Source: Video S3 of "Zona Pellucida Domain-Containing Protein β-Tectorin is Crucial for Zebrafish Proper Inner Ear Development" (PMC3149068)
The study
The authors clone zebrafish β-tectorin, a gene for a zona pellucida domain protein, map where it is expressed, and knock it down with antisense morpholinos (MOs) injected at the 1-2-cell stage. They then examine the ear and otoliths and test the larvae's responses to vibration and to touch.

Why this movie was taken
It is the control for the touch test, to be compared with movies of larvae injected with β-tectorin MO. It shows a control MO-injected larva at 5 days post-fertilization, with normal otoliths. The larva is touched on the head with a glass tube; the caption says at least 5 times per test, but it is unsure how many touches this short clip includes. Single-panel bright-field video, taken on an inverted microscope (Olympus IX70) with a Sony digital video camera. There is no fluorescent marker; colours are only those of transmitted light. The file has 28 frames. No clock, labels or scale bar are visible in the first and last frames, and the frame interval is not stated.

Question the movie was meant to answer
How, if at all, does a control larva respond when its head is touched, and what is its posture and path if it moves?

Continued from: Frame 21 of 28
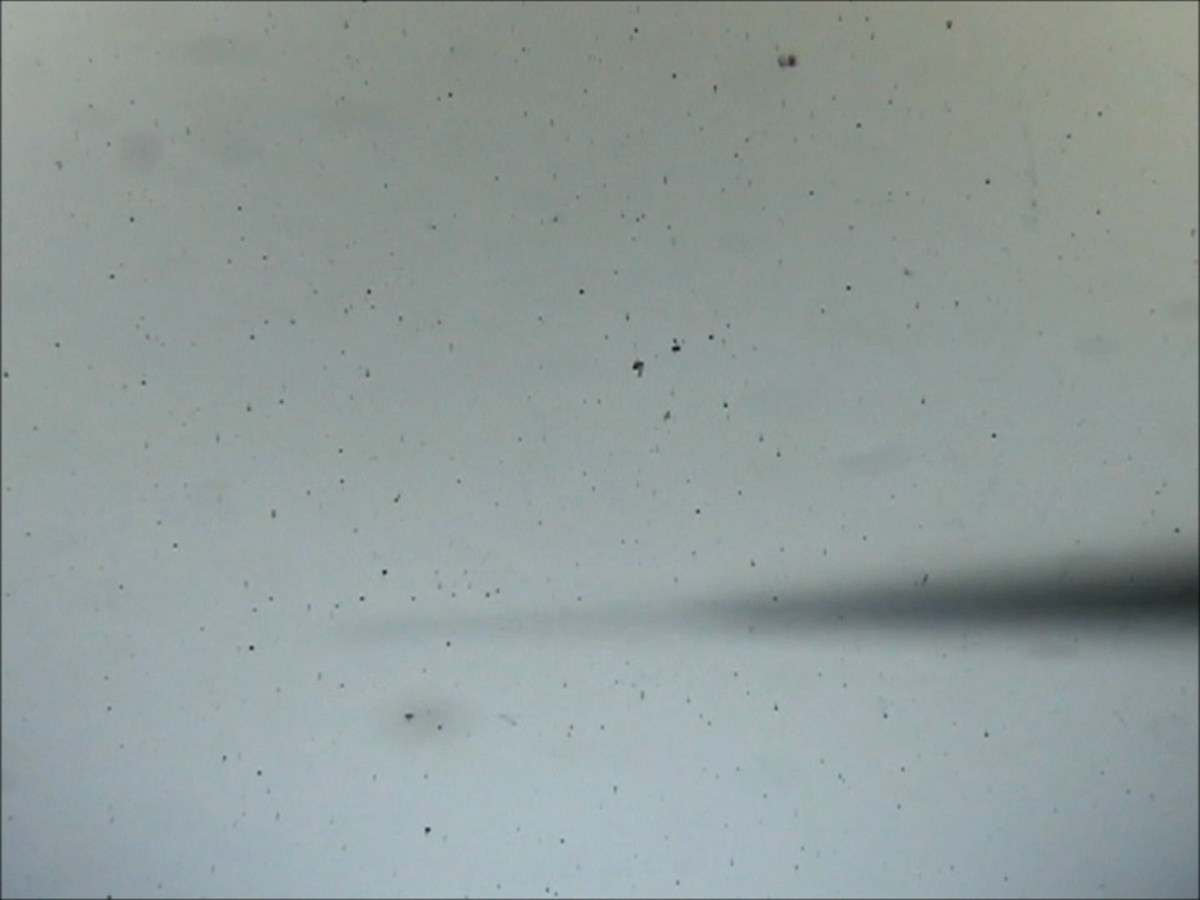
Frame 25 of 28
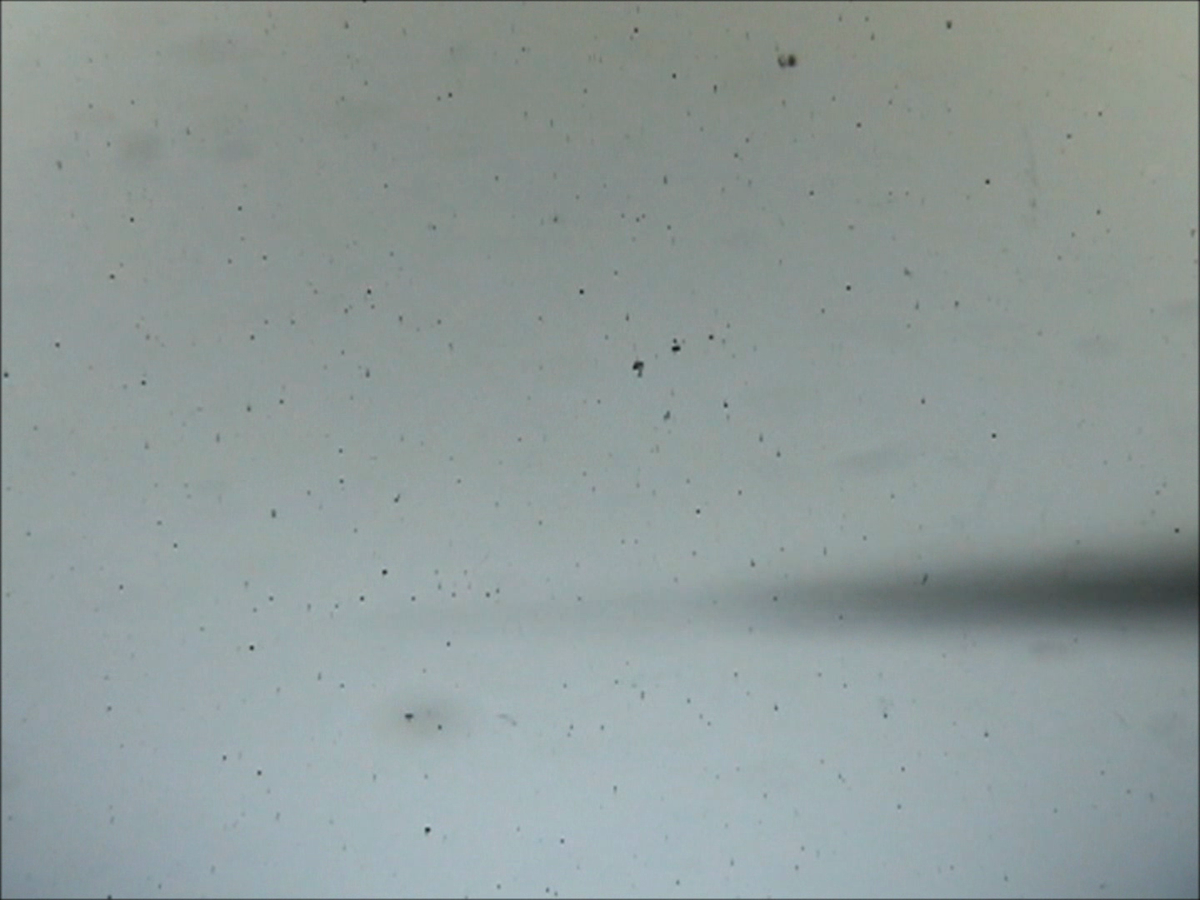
The larva remains out of view, so the single escape seen so far has still not brought it back to where it was touched, and nothing new is shown about its posture or path. The tube barely shifts, but its tip fades further into blur, which fits continued lifting out of the focal plane. The experimenter has therefore probably ended this touch trial rather than begun another.

The evidence so far supports one vigorous response, probably to one head touch. It shows that this control's sensory neurons, hindbrain and trunk muscle can launch a fast turn and swim. It cannot show how reliably they do so, or whether repeated touches would weaken the response through habituation, as occurs in other work on larval startle. Whether the otolith organs kept the larva upright after it left also remains unseen; its normal otoliths make that likely, but the longer absence adds little proof.

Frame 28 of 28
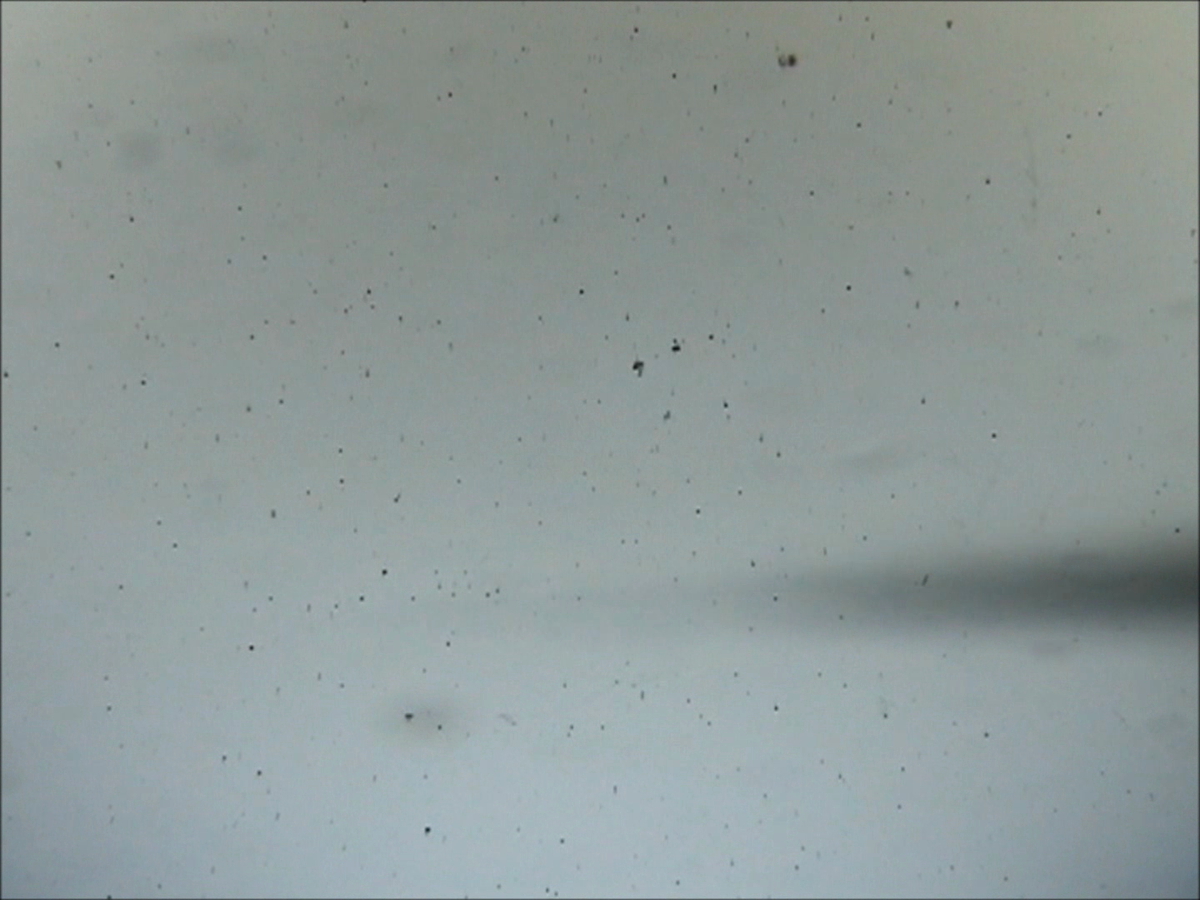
The larva stays out of view to the end of the clip, so its one visible response is a fast turn and swim that carried it away without a return to the touch site. Only the tube changes, blurring slightly more as it is probably still being lifted, so no second touch is tested.

For the control question, the larva rested upright, then, probably when its head was touched, turned sharply and left within about a frame. Touch neurons, hindbrain and trunk muscle therefore work together here. Because head touch can drive escape without the ear, a β-tectorin MO larva with otolith defects might still react; the more telling difference would probably be in its posture and path, such as rolling or circling. This clip gives only a partial reference for that comparison: the exit fits a directed escape, but body roll and the later path were never visible.

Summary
A 5-day larva detects head touch through trigeminal endings, which in other work excite hindbrain reticulospinal neurons [PMC6449028]; these drive trunk muscle on one side, then alternating tail beats. The otolith organs are not needed to trigger this escape, but help keep the fish upright. Here the larva rested upright from frame 1 to frame 11, trunk straight and pectoral fins spread. Meanwhile the tube's dark shaft moved beside its trunk and its thin, mostly hidden end swept over the head, sharpening as it was probably lowered. In frame 12 the larva turned violently: the head swept roughly 115 degrees toward the shaft's side while the trunk bowed out on the other side and the swim bladder region barely shifted, the shape of a C-bend. The tube's tip, uncovered as the head left, lay near the midline between the eyes. By frame 13 only faint curved smears remained, leading behind its original heading. Touch therefore most likely triggered the escape, although contact itself was hidden. The larva was gone by frame 14 and did not return through frame 28, while the tube was probably lifted away. The frame interval is unstated, so speed cannot be calculated.

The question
The movie answers partly. The control responds vigorously: after resting through frame 11, it turns sharply in frame 12 and has nearly left by frame 13, probably after one head touch. Its resting posture is upright, with eyes and fins on both sides of the midline (frames 1-11). Its initial path is a large turn, probably largely reversing course, followed by a fast exit. Posture during swimming is not shown, because blur hides body roll, and the later path lies outside the field. Frames 14-28 show no return, which fits a directed escape but cannot exclude rolling or wider circling. For comparison, the study's morphant movies show larvae resting on their side under the microscope (Videos S4, S6) and moving along looping paths (S5, S7). One control response also cannot show reliability across five touches.

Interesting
1. The larva stayed still while the tube's end passed over its head for many frames, then escaped as the tube came nearer its plane, without any visible forward thrust. This could reflect a touch threshold crossed only at firm contact. Confidence is low to moderate, since the tip was hidden against the head. Test: high-speed video from the side with calibrated probe speed and force, with and without lateral line ablation or in darkness.

2. The body formed a deep one-sided curve although the tip lay near the midline. In other work, touch on one side drives a turn away from it [PMC6449028, PMC4904276]; a midline touch may leave the side to small biases, including the tip's earlier pass over the far half of the head. Confidence is low, because the moment of contact is unseen. Test: touch left, right and midline sites at about 1,000 frames per second, with calcium imaging or ablation of Mauthner cells.

3. The swim bladder appears inflated, whereas no comparable dark-rimmed bladder is evident in the morphants of Videos S4 and S6. In other work, loss of utricular gravity sensing leaves it underinflated, presumably because larvae cannot orient toward the surface to gulp air [PMC10281257]. Inflation would suggest earlier balance was adequate, but general developmental delay could also explain the morphants. Confidence is moderate for inflation, low for the inference. Test: score inflation against otolith defects, body growth and posture in control and β-tectorin MO siblings.

